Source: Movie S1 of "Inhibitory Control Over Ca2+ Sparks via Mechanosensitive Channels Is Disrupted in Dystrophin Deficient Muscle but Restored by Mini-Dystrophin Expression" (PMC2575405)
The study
The authors isolate single intact muscle fibres from the interossei (paw) muscles of adult wild-type mice, mdx mice (which lack dystrophin, a model of Duchenne muscular dystrophy) and mdx mice expressing a shortened mini-dystrophin. They image calcium inside the fibres at rest and while the bathing solution is made hypertonic or hypotonic, and test blockers of mechanosensitive channels.

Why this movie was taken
It shows one mdx fibre, the one in Fig. 8A, challenged with hypertonic solution (Ringer's with 300 mM sucrose added, 2 mM calcium). The fibre is loaded with the calcium dye Fluo-4, which is brighter when calcium rises. Intensity is shown in false colour, apparently from black and blue (low) through green and yellow to white (high). Single-panel confocal XY time series, 512 by 512 pixels, about 0.9 images per second, about 50 distinct images, room temperature. No clock is printed. The scale bar is 20 µm in Fig. 8A, presumably the same here.

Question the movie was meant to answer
How does calcium inside a dystrophin-lacking fibre behave in space and time during hypertonic challenge?

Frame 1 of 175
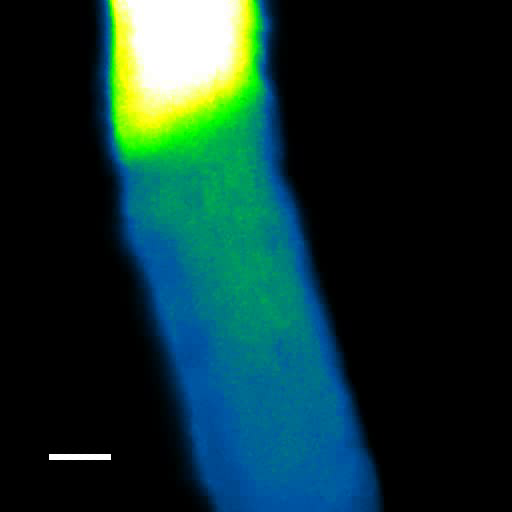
This is one skeletal muscle fibre, a single long multinucleate cell packed with myofibrils. At rest, the sarcoplasmic reticulum (SR) pumps and stores calcium, keeping it near 100 nM in the cytosol. Excitation normally opens ryanodine receptors through the T-tubule voltage sensors, and SERCA then quickly takes the calcium back up. Dystrophin ties the cortical cytoskeleton to the membrane and matrix; without it, as here, the sarcolemma is fragile and, in other work, mechanosensitive calcium entry and SR release are poorly restrained. Sucrose draws water out, shrinking the fibre and deforming membrane and T-tubules, so the experiment asks whether that stress unleashes calcium.

The fibre is already far from uniform. One stretch has Fluo-4 saturated across its core, while the adjoining cytoplasm is much dimmer, with only a shallow gradient along it. The bright zone spans nearly the full width and ends in an oblique edge some 10–20 µm deep if the bar is 20 µm. Freely diffusing dye would not pile up so abruptly, so this is probably locally high calcium, sustained by release or entry faster than uptake and buffering can clear it. One frame cannot tell an advancing wave from a stationary, perhaps damaged, segment, or show when sucrose arrived.

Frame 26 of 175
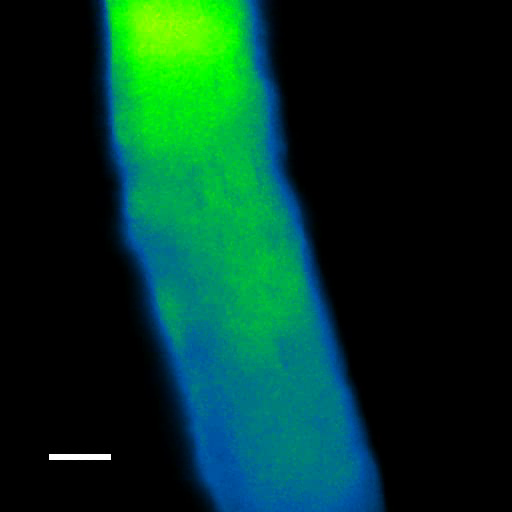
The fibre has just finished a local calcium release that spread a short way, stalled and was cleared, so this was a reversible event rather than the permanently damaged segment I had allowed for. The front first crept about 8 µm into quieter cytoplasm, then blurred as calcium behind it fell throughout the bright segment over roughly 3–4 s (estimated from the image rate). The sarcolemma looks fuller beside the bright front, but by no more than brighter dye would make it look, so the movie shows no clear contraction here.

Spread and recovery over seconds, far slower than a twitch transient, suggest regenerative ryanodine-receptor release that failed to recruit SR further along, followed by SERCA uptake. Membrane entry could have triggered it; the movie cannot say.

Recovery is incomplete: that segment stays above its neighbour, and its far core is slightly brighter again in the latest frame, possibly a new release. At about the same time a faint streak starts to brighten just beneath the sarcolemma of one flank, well beyond the old front. The quieter stretch has also risen modestly, through weak release or dye concentrated by water loss, although no narrowing shows.

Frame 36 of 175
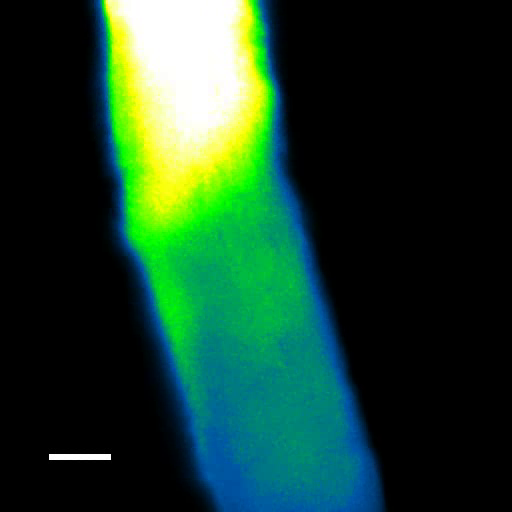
The same segment of the fibre is releasing calcium again, confirming the new release suspected earlier: its stores had refilled, or never fully emptied, within seconds. Fluo-4 rises first deep in the segment's core, then saturates as a front invades quieter cytoplasm over roughly 3 s, at about 15 µm/s if the bar is 20 µm. That is far too slow for an action potential, and fits calcium diffusing between release sites and opening further ryanodine receptors. Part of the advance may be calcium rising in place.

The front is oblique, leading along one flank. On that flank, beyond the front, the streak beneath the sarcolemma brightens and lengthens until it almost meets the front. It grew while dim cytoplasm still separated the two, which points to a second, peripheral source, either membrane entry or local SR release. The far stretch barely changes, so its SR has not been recruited.

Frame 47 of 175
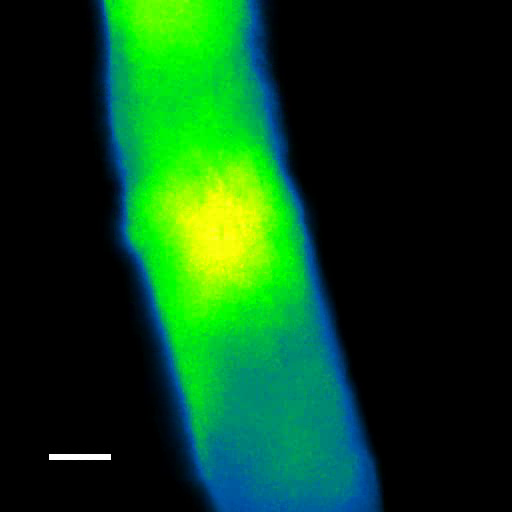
The release has turned from a spreading front into a travelling pulse, with SR uptake now clearing calcium behind it. Over roughly 3–4 s, the segment that was saturated falls well below saturation, while cytoplasm ahead that was quiet rises, leaving an isolated high-calcium island. Its peak shifts about 8 µm between the last two images, near 7 µm/s if the bar is 20 µm. Regions that released first recover first, so store depletion or ryanodine-receptor inactivation probably ends release locally before SERCA wins.

The pulse weakens as it advances, so each new stretch probably releases less. The peripheral streak has lengthened about 25 µm farther down its flank while its near part merged with the pulse and widened inward, linking the two sources and helping fill the lagging flank, so the oblique front is now more nearly transverse. Beyond that flank, the far stretch remains largely unrecruited.

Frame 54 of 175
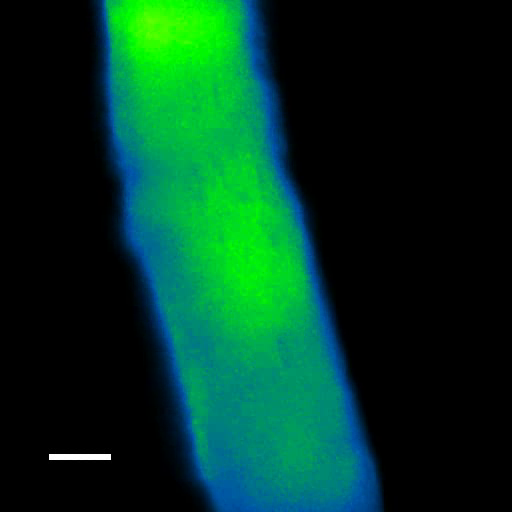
The pulse has died out in place: over about 2 s the fibre has cleared most of the calcium island, without any new front entering the far stretch. Its peak slid only about 15–20 µm onward and toward the opposite flank, fading as it went, so part of this drift probably reflects uneven clearance and diffusion rather than fresh release. The flank that carried the peripheral streak, and led the front, now has some of the lowest calcium in this segment, with only a thin subsarcolemmal remnant farther along. That fits the earlier rule that regions releasing first recover first, and argues against strong, sustained entry there.

Deep in the segment where earlier releases began, Fluo-4 dipped and then brightened again, more focally. A third release may be starting, which would make this a repeating source whose SR partly reloads between events. The rise is still small, so this remains tentative.

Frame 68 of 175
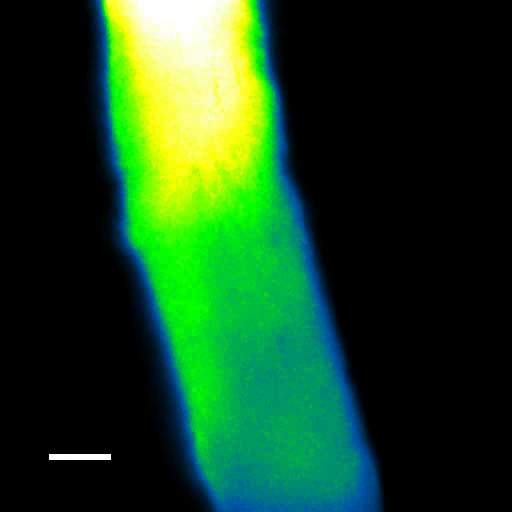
The third release is real: the same core focus has fired again, roughly 10 s after the second (estimated from the image rate), so this segment behaves as a repeating source. Fluo-4 intensified slowly at the focus, then climbed to saturation as a front ran down the fibre at about 15–20 µm/s if the bar is 20 µm, much as before, which implies the SR had reloaded enough to regenerate it.

The subsarcolemmal streak also returned on its flank, but it now grew first and strongest about 25 µm farther from the focus than at the start of the last round, where its remnant had lingered. It then lengthened back past the old site, while dim cytoplasm still separated it from the front, and merged with it. It is therefore a second, intermittent source spread along a length of that flank, either membrane entry or peripheral SR release; an invisible link between the two cannot be excluded.

The front leads along that flank, which cleared first last time, and lags on the opposite flank, where the island lingered and is still fading. That probably reflects SR or ryanodine receptors still refractory there, plus help from the streak. The far core remains unrecruited.

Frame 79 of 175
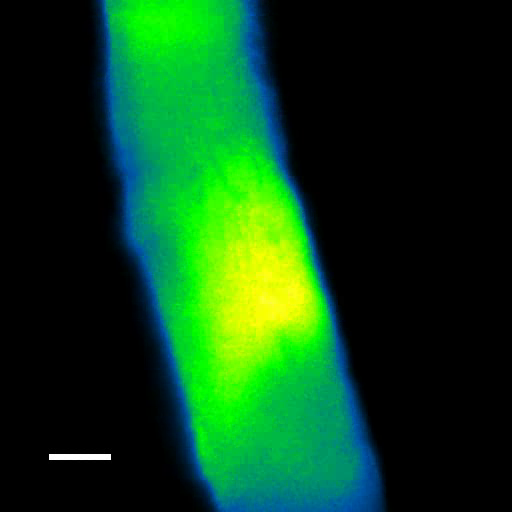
The third release has repeated the second one's course: the front has detached from its source and become a travelling pulse, while SR uptake clears the segment behind. The core focus fell from saturation to a modest residue over about 3–4 s (estimated from the image rate). The high-calcium front meanwhile moved roughly 50 µm down the fibre, near 15 µm/s if the bar is 20 µm. Such a steady pace suggests continuing release at the front, since simple spreading would slow and blur it, but the peak is dropping, so the regeneration is probably weakening.

The flank I called refractory has now been recruited and holds the peak, so its SR was at most delayed. The streak's flank has mostly cleared already beside the pulse. Farther on, calcium along that flank has risen clearly, almost to the far end and more than in the previous round, and it now joins the pulse. The core and opposite flank of the far end have barely changed, so recruitment there is confined to one edge.

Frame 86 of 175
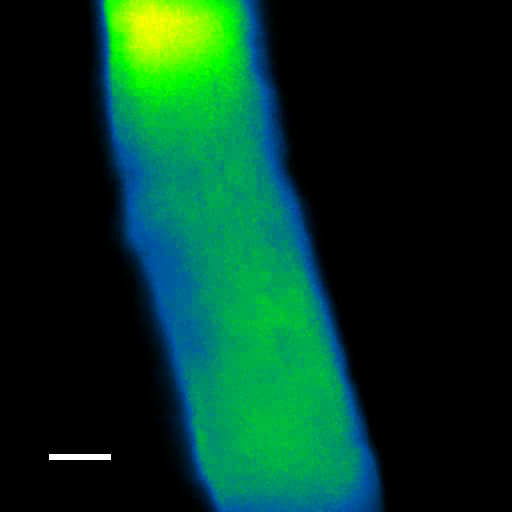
The fibre is ending one release and beginning another: the third pulse has died out while the core focus rises again. Over about 2 s (estimated from the image rate), the pulse lost most of its calcium almost where it stood. The apparent steady pace I took as continuing release therefore did not last. Uptake and buffering probably overtook failing regeneration. Cytoplasm just ahead brightened only slightly, as expected from spreading calcium or weak release, and the far SR again sent no front onward.

The focus began to rise before the old pulse had cleared, slowly at first and then faster, roughly 9 s after the previous rise began. This near-regular rhythm suggests that SR reloading or ryanodine-receptor recovery sets the timing, although the true origin may lie outside the view. The focus is strongest toward the flank where fronts have led, yet the streak farther along that flank remains low. The focus is therefore rising without the streak's visible help.

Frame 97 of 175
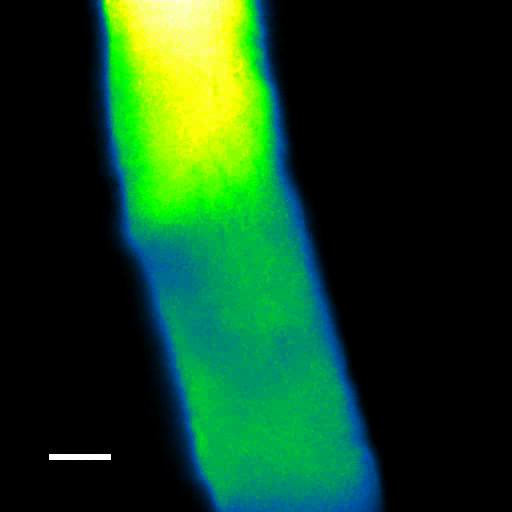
The fibre has launched its fourth release, and the core focus came first. Calcium there rose over about 2 s, but saturated Fluo-4 only in a small patch, much less than in the first three releases, so this one is weaker. A front then ran roughly 40 µm down the fibre in about 3 s (estimated from the image rate), near 13 µm/s if the bar is 20 µm. The advancing edge is dimmer than the cytoplasm behind it, so each newly recruited stretch probably releases less calcium, as in earlier rounds.

The subsarcolemmal streak has returned, clear only in the latest frame and far down its flank, beyond a strip still low in calcium. It therefore lagged the focus by seconds and did not trigger this release, though it may yet help the front along. Whether it is entry or local SR release remains open.

The leading flank is already falling behind the front, while the opposite flank has filled. Repetition at nearly the same place and pace argues for reloading SR, although the smaller peak suggests that reloading, or the number of receptors ready to open, is no longer complete.

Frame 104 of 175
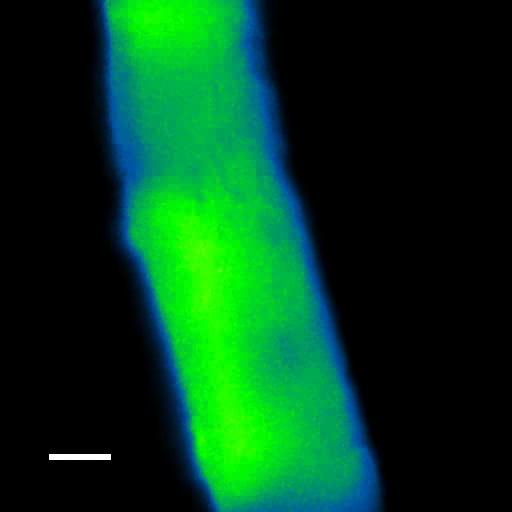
The fibre's fourth release has taken a new course: the peripheral source has outgrown the front and recruited much of the far stretch, which earlier rounds had raised mainly along its edge. As the front slowed and faded over the first second or so, the subsarcolemmal streak strengthened near the far end, with dimmer cytoplasm still between them. By the next image, calcium had risen along about 100 µm of that flank (if the bar is 20 µm) and well into the core. That is too fast for the old front to have crossed at its earlier pace, so many sites probably released nearly together, perhaps primed by the streak and the last pulse. Whether entry or local SR release ignited it remains unresolved.

The opposite flank stays low, perhaps because its SR is depleted or refractory. SR uptake has meanwhile cleared most of the original segment, leaving a residue at the focus. A sharp border separates cleared from active cytoplasm; the shoulder the sarcolemma seems to form there is a standing kink in the fibre that shows more when dye beside it is bright.

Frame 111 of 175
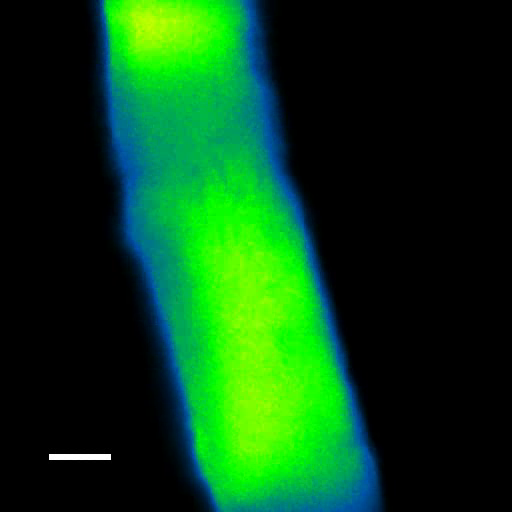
The fibre is now carrying the far-stretch release sideways, from the streak's flank across the core toward the opposite sarcolemma. Over about 2 s (estimated from the image rate), the peak shifts roughly 7–13 µm across if the bar is 20 µm, while SR uptake and buffering probably begin to clear the flank that released first. The opposite flank fills along most of this stretch, so I was wrong to suggest its SR might be depleted or refractory; the wave simply had not reached it. Fluo-4 brightens slightly at the peak as it moves, whereas diffusion alone would dilute it, so ryanodine receptors are probably still releasing fresh calcium. This direction supports a start near the streak's membrane, though not what opened it.

Meanwhile the core focus, after holding a residue, rises clearly in the latest image, probably starting a fifth release. Low-calcium cytoplasm separates it from the far wave, so two parts of one fibre are cycling out of phase.

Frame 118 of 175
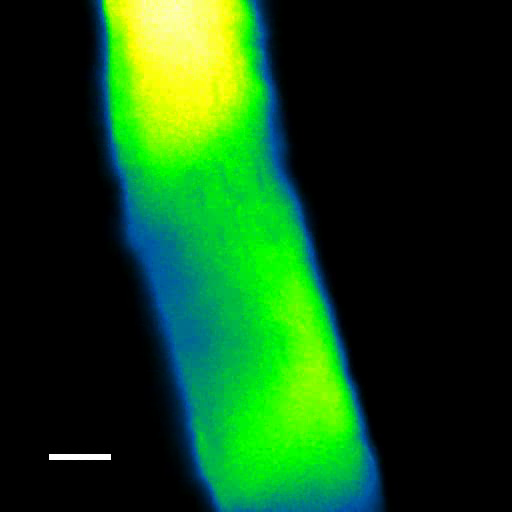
The fibre's fifth release is now confirmed: the core focus has driven Fluo-4 high but short of saturation, to a lower peak than in the fourth round, and its front has run about 30 µm down the fibre in roughly 2 s (estimated from the image rate), near 13 µm/s if the bar is 20 µm. It began about 8 s after the fourth, so the far-stretch wave has not silenced this source. That fits each region's SR reloading largely on its own schedule.

Meanwhile the far wave has finished crossing. Its peak moved another 15–20 µm and now lies along the opposite sarcolemma, only slightly dimmer, while the streak's flank has fallen to some of the lowest calcium inside the fibre. Release there has evidently stopped, with uptake and buffering probably clearing it, again arguing against sustained entry.

The low-calcium gap is filling toward the opposite flank, where front and fading wave nearly join, probably through diffusion plus weak release.

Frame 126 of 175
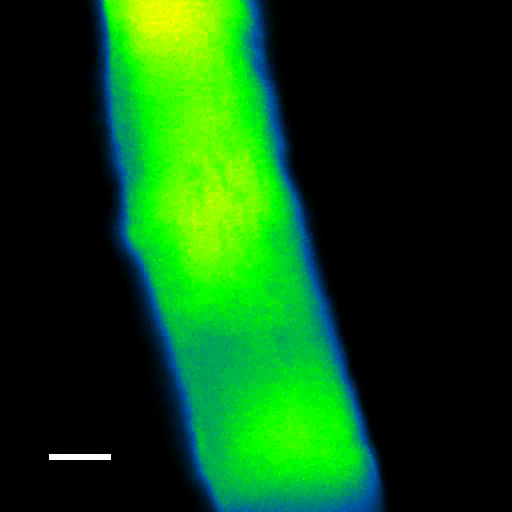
The fibre's fifth release has become a travelling pulse and is re-entering cytoplasm used by the far-stretch wave. Its leading edge has covered about 40 µm in roughly 2 s (estimated from the image rate), near 18 µm/s if the bar is 20 µm, without slowing. Behind it, calcium at the core focus falls from its peak, so uptake and buffering are again outpacing release there.

The streak's flank beside the pulse, nearly the lowest calcium in the fibre a moment ago, now rises with no distinct streak ahead. Its SR has probably recovered enough to release again within several seconds, although the pulse is dimmer and diffusion contributes. The streak is thus not needed for every advance.

The far wave shrinks into a fading island near the far end. Its peak shifts back from the opposite sarcolemma toward the core, probably through uneven clearance. A lower-calcium strip still separates it from the pulse.

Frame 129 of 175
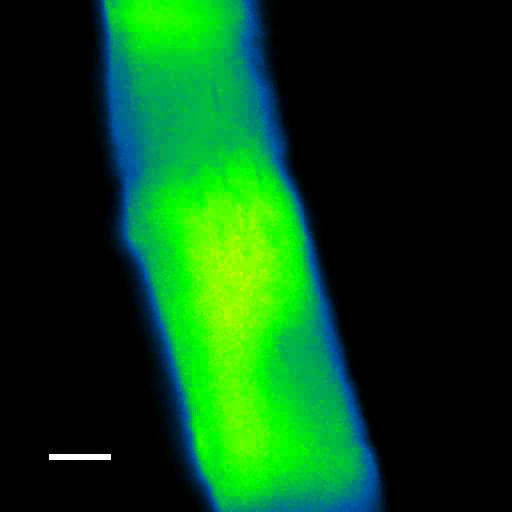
The fibre's far stretch is releasing calcium again, about 8 s after its first large release, so its SR has also reloaded and this region now cycles too. Within about one image interval (roughly 1 s), Fluo-4 rises some 60 µm along the streak's flank and core, if the bar is 20 µm, bridging the low-calcium strip to the old island. The fifth pulse's peak moved only about 20–25 µm, so a single front at that pace cannot explain the whole rise. Several sites probably released almost together, perhaps aided by the peripheral source, although no separate streak is clearly resolved.

The opposite flank stays low beside this new activity, and the far island dims there. That flank released last, so it may still be recovering, or the wave may not have reached it yet. Behind the pulse, the original segment clears sharply and the focus keeps falling, as uptake and buffering outpace release.

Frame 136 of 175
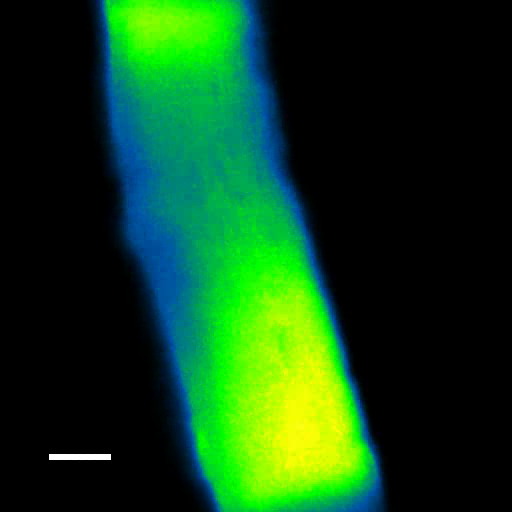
The far stretch of the fibre is again carrying its release sideways, repeating the crossing seen after the fourth round. Over about 2 s (estimated from the image rate), the peak moves roughly 15–20 µm from the core toward the opposite sarcolemma, if the bar is 20 µm. Fluo-4 brightens there as it goes, so ryanodine receptors are probably adding fresh calcium rather than existing calcium merely spreading. The opposite flank I suspected might still be recovering has filled strongly: the wave simply had not arrived. A second crossing in the same direction supports a start near the streak's side, although the trigger remains unknown.

Behind it, uptake and buffering clear the streak's flank and the middle segment, which fall well below the wave; strong sustained entry there again looks unlikely. Meanwhile the core focus stops falling and rises, probably beginning a sixth release about 8 s after the fifth. The low-calcium gap between them shows that the two regions are still out of phase.

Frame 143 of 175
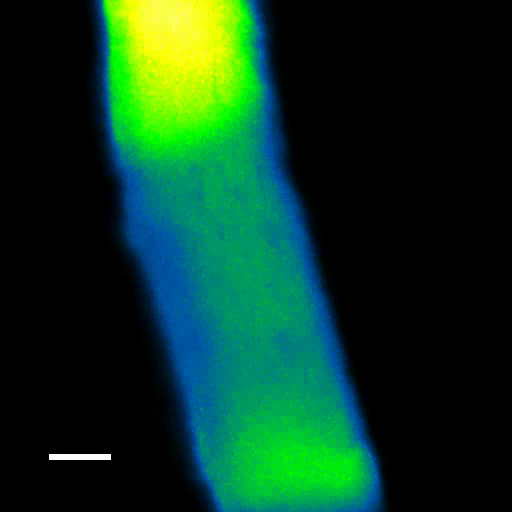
The fibre's sixth release is confirmed, but it is weaker: the core focus reaches only about four-fifths of the display range, below every earlier peak. Its front has run roughly 25–30 µm down the fibre in about 2 s (estimated from the image rate), near 13 µm/s if the bar is 20 µm, so the pace has held while the amplitude fell. It again leads along the streak's flank, but no streak is visible ahead, so this release has started without visible help from the periphery.

Meanwhile the far wave has ended. In the first image interval it was still advancing: calcium rose further in the last corner between the opposite flank and the far end while falling behind. Within about one more interval it then dropped steeply almost everywhere, leaving a fading remnant near the far end and opposite flank, as uptake and buffering outran release. The middle and far stretches are now low together, so the new front enters cytoplasm that has cleared, though whether its SR has reloaded is not yet shown.

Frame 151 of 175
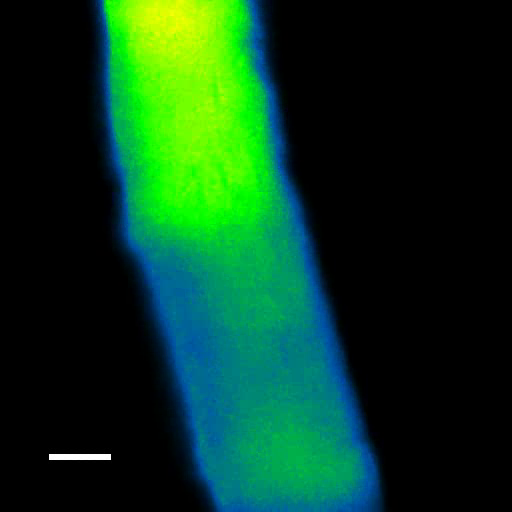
The fibre's sixth release is invading the middle stretch, so the SR there, which I had left in doubt, has reloaded at least enough to respond. The front's opposite flank advanced steadily by about 30 µm in 2–2.5 s (estimated from the image rate), near 13 µm/s if the bar is 20 µm. The streak's flank led at first, then slowed sharply, so the oblique edge has become nearly transverse. No streak appeared ahead, and calcium there remains low; the missing peripheral source may have cost that flank some help, or its SR may be less recovered.

Each newly reached region is dimmer than the focus was, suggesting weaker release. Fluo-4 is also falling at the focus and along the streak's flank behind the front, as uptake and buffering begin to prevail, though no separate pulse has detached yet.

The far remnant dropped within about one image, then held low, its peak drifting back toward the core. The far SR has not fired again.

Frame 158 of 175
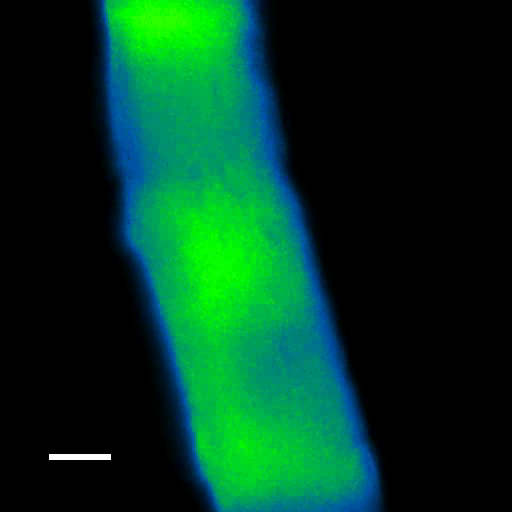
The far stretch of the fibre has fired a third time, about 9 s after its second release (estimated from the image rate), so it too is a repeating source. Along the streak's flank, calcium first crept up diffusely. Within about one image interval it then rose clearly over some 70 µm (if the bar is 20 µm), while the sixth pulse's peak moved only about 16 µm. One advancing front cannot cover that, so many sites probably released almost together. No discrete streak preceded the rise, so the trigger stays open, but that flank's SR had evidently recovered, contrary to one explanation I gave for its lag.

The sixth release has meanwhile detached as a pulse, since uptake and buffering cleared the middle of the original segment behind it. The focus is still falling, with no seventh rise yet. Cytoplasm toward the opposite flank stays low beside the new activity; in earlier rounds the crossing wave filled it afterwards.

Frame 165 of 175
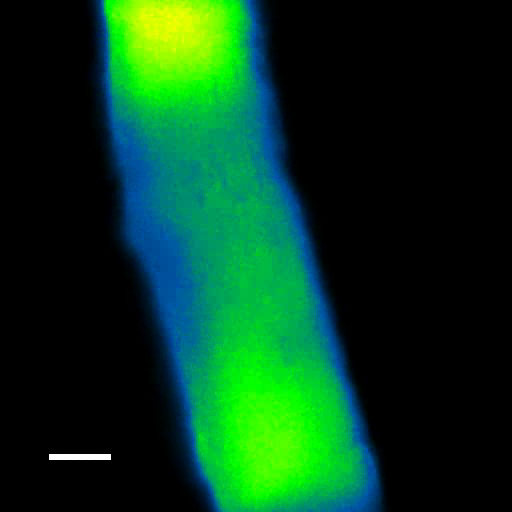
The fibre's core focus has begun a seventh release, about 8 s after the sixth began (estimated from the image rate), so the repeating source has kept its rhythm. Calcium rose only slightly there at first, then sharply within about one image interval, while its edge moved some 10–15 µm down the fibre if the bar is 20 µm. Part of that advance may be calcium rising in place. The middle stretch ahead is still low and no streak is visible.

Meanwhile the sixth pulse has merged into the far-stretch release and lost its own peak. The combined calcium is starting a third crossing in the same direction: the streak's flank clears first, as uptake and buffering overtake release, and the low pocket toward the opposite flank partly fills. The far peak brightened before shifting about 5–10 µm across, then broadened with little further gain. Fresh ryanodine-receptor release probably drove the brightening, but diffusion may explain much of the later sideways filling.

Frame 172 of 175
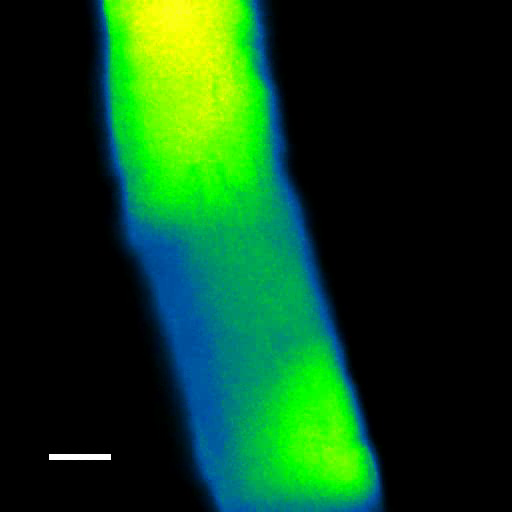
The fibre's seventh release is now a full front, but the weakest yet. Calcium at the core focus climbs only to about three-quarters of the display range, then levels off, while the front advances about 30 µm in roughly 2 s (estimated from the image rate), near 14 µm/s if the bar is 20 µm and without slowing. Steady advance with a dimmer edge fits regenerative but weakening ryanodine-receptor release. It needs no streak ahead.

The far stretch has meanwhile completed most of its third crossing. Its peak shifts about 20 µm to the opposite sarcolemma without losing brightness. That weakens my suggestion that diffusion explained the sideways filling: fresh SR release is probably sustaining it. The streak's flank has cleared, again arguing against strong, sustained entry there. Low calcium still separates the regions.

Near the movie's end both regions still reload and fire, without sustained calcium overload, but the focus is running down: since the third release each peak has been lower than the last, although calcium between releases has hardly changed. Its SR probably refills less fully each time, or fewer receptors open.

